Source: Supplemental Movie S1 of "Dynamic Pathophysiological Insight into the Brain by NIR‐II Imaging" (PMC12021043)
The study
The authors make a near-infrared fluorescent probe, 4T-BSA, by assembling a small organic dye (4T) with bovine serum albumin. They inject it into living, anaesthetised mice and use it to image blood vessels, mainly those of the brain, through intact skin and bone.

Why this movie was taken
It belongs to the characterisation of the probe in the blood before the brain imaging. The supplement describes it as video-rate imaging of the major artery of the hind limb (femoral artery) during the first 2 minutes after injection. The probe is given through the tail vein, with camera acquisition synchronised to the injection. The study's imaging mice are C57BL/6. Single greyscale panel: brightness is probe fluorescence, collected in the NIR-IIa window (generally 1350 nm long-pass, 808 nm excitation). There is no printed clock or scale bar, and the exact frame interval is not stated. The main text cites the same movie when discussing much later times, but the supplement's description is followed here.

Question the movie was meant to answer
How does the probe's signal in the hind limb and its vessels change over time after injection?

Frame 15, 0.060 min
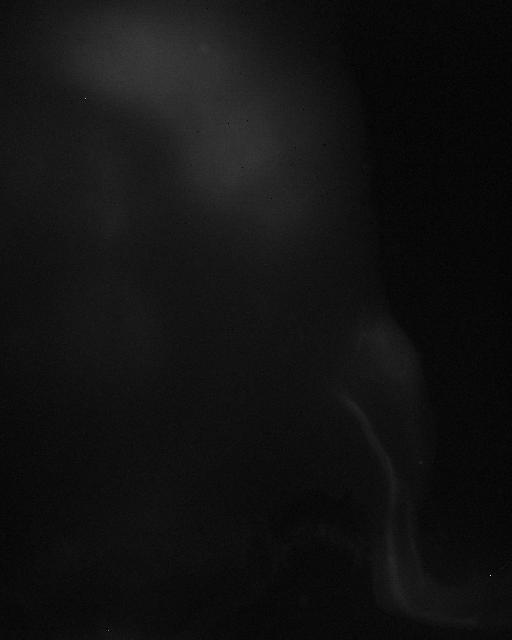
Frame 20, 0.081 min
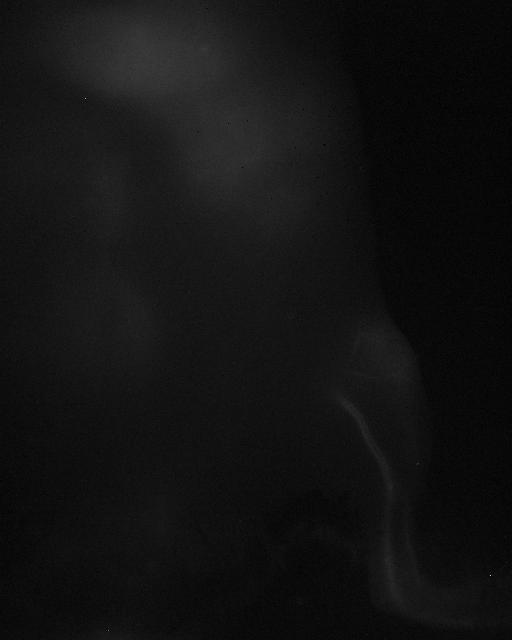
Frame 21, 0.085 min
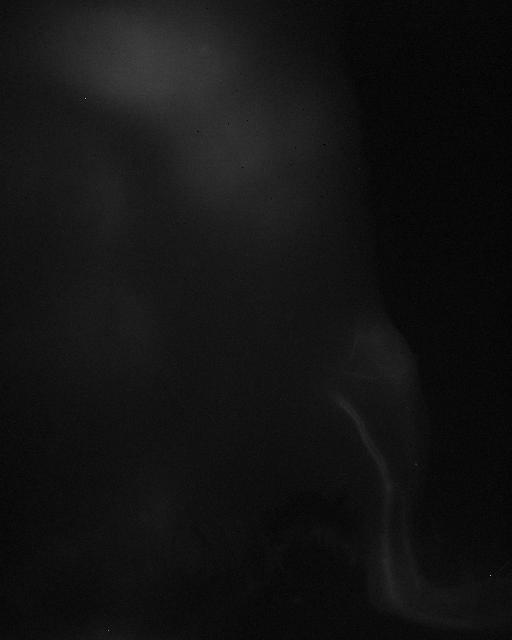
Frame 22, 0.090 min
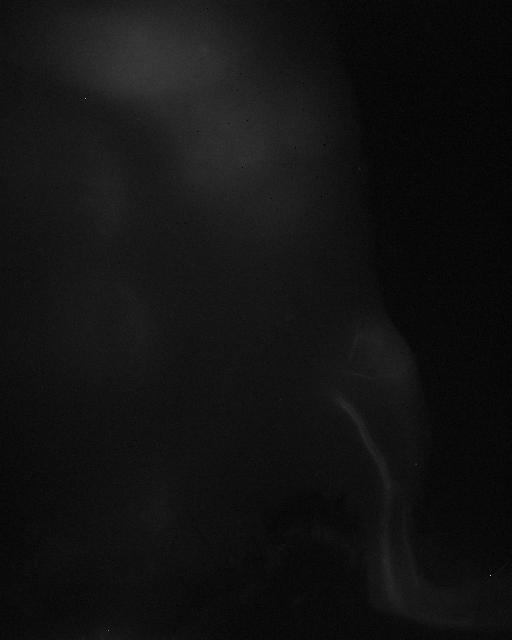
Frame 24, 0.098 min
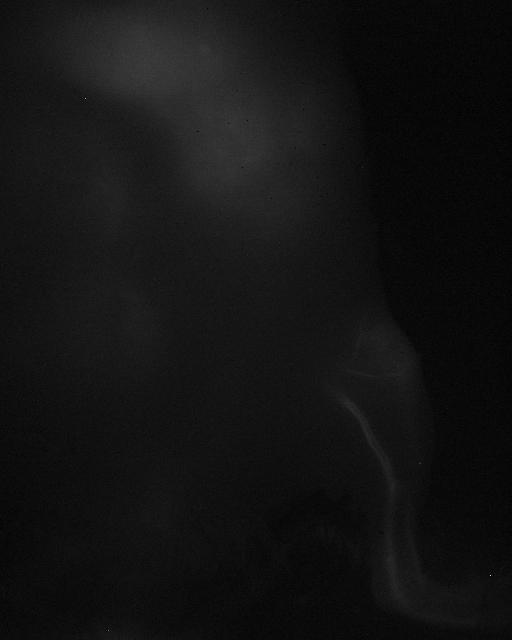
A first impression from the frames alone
4T-BSA enters the circulation in at least two extra pulses, each announced by a pelvic-midline flare. The notes record a pelvic-midline and tail-base flare about 1.5 s before the central bed and leg artery brighten, first near frames 17-25 and again near frames 125-133. The knee, liver-like organ and leg vein follow in the second surge. The kymograph shows a sharp step near 0.57 min. A gain change would lift everything at once, so the staggered order points to separate loads travelling tail vein to heart to arteries. This matters because the input is then not one bolus, and later rises cannot be read as simple probe kinetics. Separate syringe pushes or washout from the tail vein are guesses at the cause. Recirculation is unlikely for the late surge, because it comes about half a minute in and starts at the tail.

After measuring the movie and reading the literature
Probe entered the mouse in many separate steps
In this one mouse the dye did not arrive as a single shot: 18 separate brightness steps appear near the tail, 16 or 17 of them followed six to nine frames later by a step in an abdominal organ, so the "rise after injection" mostly records how the dye was delivered.

Untested first: there is no injection log, no view of the needle and no second animal. What follows describes one mouse; the cause is inferred.

The mouse receives a fluorescent probe through a tail-vein catheter while its belly and hind limb are filmed. The paper calls this a 150-200 uL bolus synchronised with the camera. The movie shows the probe entering in many portions.

The clearest case starts at frame 126. After about 75 quiet frames, tail base and pelvic midline brighten together. Seven frames later the central abdominal bed and knee rise, then leg and spleen at 134 and foot at 135. At frames 127-131 the pelvis is up 17% and the bed 2%; by 137-142 the bed is up 43%. The event near frame 17 runs similarly, though limb movement overlaps it and several regions were still rising.

The first reader counted two events. I find 18 tail steps after frame 10. A bed step follows 6-9 frames later in 16 or 17 of 18, depending on the peak rule, against 2.3-2.6 for shifted times; all 16 bed steps follow a tail step. Leg steps follow in 16 of 18. Thresholds and tail boxes do not matter. Far background gives 4 of 18, at chance; background beside the leg gives 9, as scatter would. This order rules out a camera or laser change, and the steps are not locked to breathing.

One part of the reader's story is not shown. Tail and pelvis are simultaneous, or the pelvis is a frame ahead. They lead together; movement from one to the other is not resolved. Calling the pelvic patch a vein and the bed a kidney is inference.

The consequence is practical. Windows just after tail steps fill 37% of the time but hold 96% of the bed's rise and 77% of the leg's. Only 25-30% of the rise is present by frame 125. The two-minute curve mainly records delivery. The thigh vessel, with 60% in the windows, also has a slower component.

Separate hand pushes are likeliest. A flush, a kink, or a vein releasing dye in bursts would look alike. The two brain movies cannot repeat the test.

Figures 1-6 and the supplement text do not mention it; Figure S6, the one figure of this experiment, could not be displayed. That injection timing reshapes the input curve is known in mouse PET (PMC12996576), where area-based fits survived it. This is a clear new instance, useful as a caution.

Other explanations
1. Gain, exposure or laser step (<2%). Seen: tail leads bed by 6-9 frames in 16-17 of 18; far background shows no matching steps even with equal peak numbers (4 of 18, null 2.7). Against me: weak lag-0 background correlation over the full movie.

2. Recirculation of one bolus as the cause of the steps (<2%). It cannot restart irregular tail/pelvis-first steps after about 75 quiet frames. It may add to the slow rise.

3. Breathing releasing dye from the tail (~3%). Breaths come every ~5 frames throughout, pause included; 18 tail steps are not locked to them (R 0.15, p~0.67). A rare large gasp is not seen in the breath intervals around 126.

4. Movement or tail handling (~2%). Limb jumps at 20-28 only. Ordered delays are not expected. Handling of the tail during injection would be part of rival 5 or of the main reading.

5. One continuous push held up and released by the tail vein, a kinked line or a later flush (~15%). Same downstream traces; cannot be separated without a log. Untested.

6. Organ uptake or dye chemistry (<2%). It cannot lead at the tail and pelvis.

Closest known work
Nearest, opened: PMC12996576. 112 mice, dynamic PET. Injecting over 15, 30 or 60 s changes the input curve's peak, not its area; most kinetic parameters stay stable; three 30 uL doses 15 min apart were resolved. Same: delivery shapes the input. It cuts against alarm, since area-based fits with a measured input are robust. Left as new: only that an intended bolus in this NIR-II movie is an 18-step train visible in the pixels.

PMC7303218 (opened in part): NIR-II dye, hindlimb imaging, 150 uL tail-vein 'bolus'; passages read do not describe pulsed entry.

PMC3485229 and PMC2626246 (abstracts only): ICG time-series perfusion in mice; the first uses bolus arrival and rise times after tail-vein catheter injection.

PMC4635168 (abstract only): tail-vein extravasation biases small-animal PET (rats); a different injection fault.

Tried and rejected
Duplicate frames, gain step, motion and breathing lock were tested and rejected as the cause. My first background control (one detectable peak) was too weak; it was redone with equal peak numbers. Rejected: the reader's count of two pulses (too few), and any claim that the pulse is seen moving from tail to pelvis (simultaneous). Pelvis-to-bed correlation was ambiguous. Two of 18 tail steps (137, 180) have no bed step by the fixed threshold. The other movies could not test the order. Seven literature searches (16-18, 22-24, 29) found no report of this pattern; they cover open titles and abstracts only.

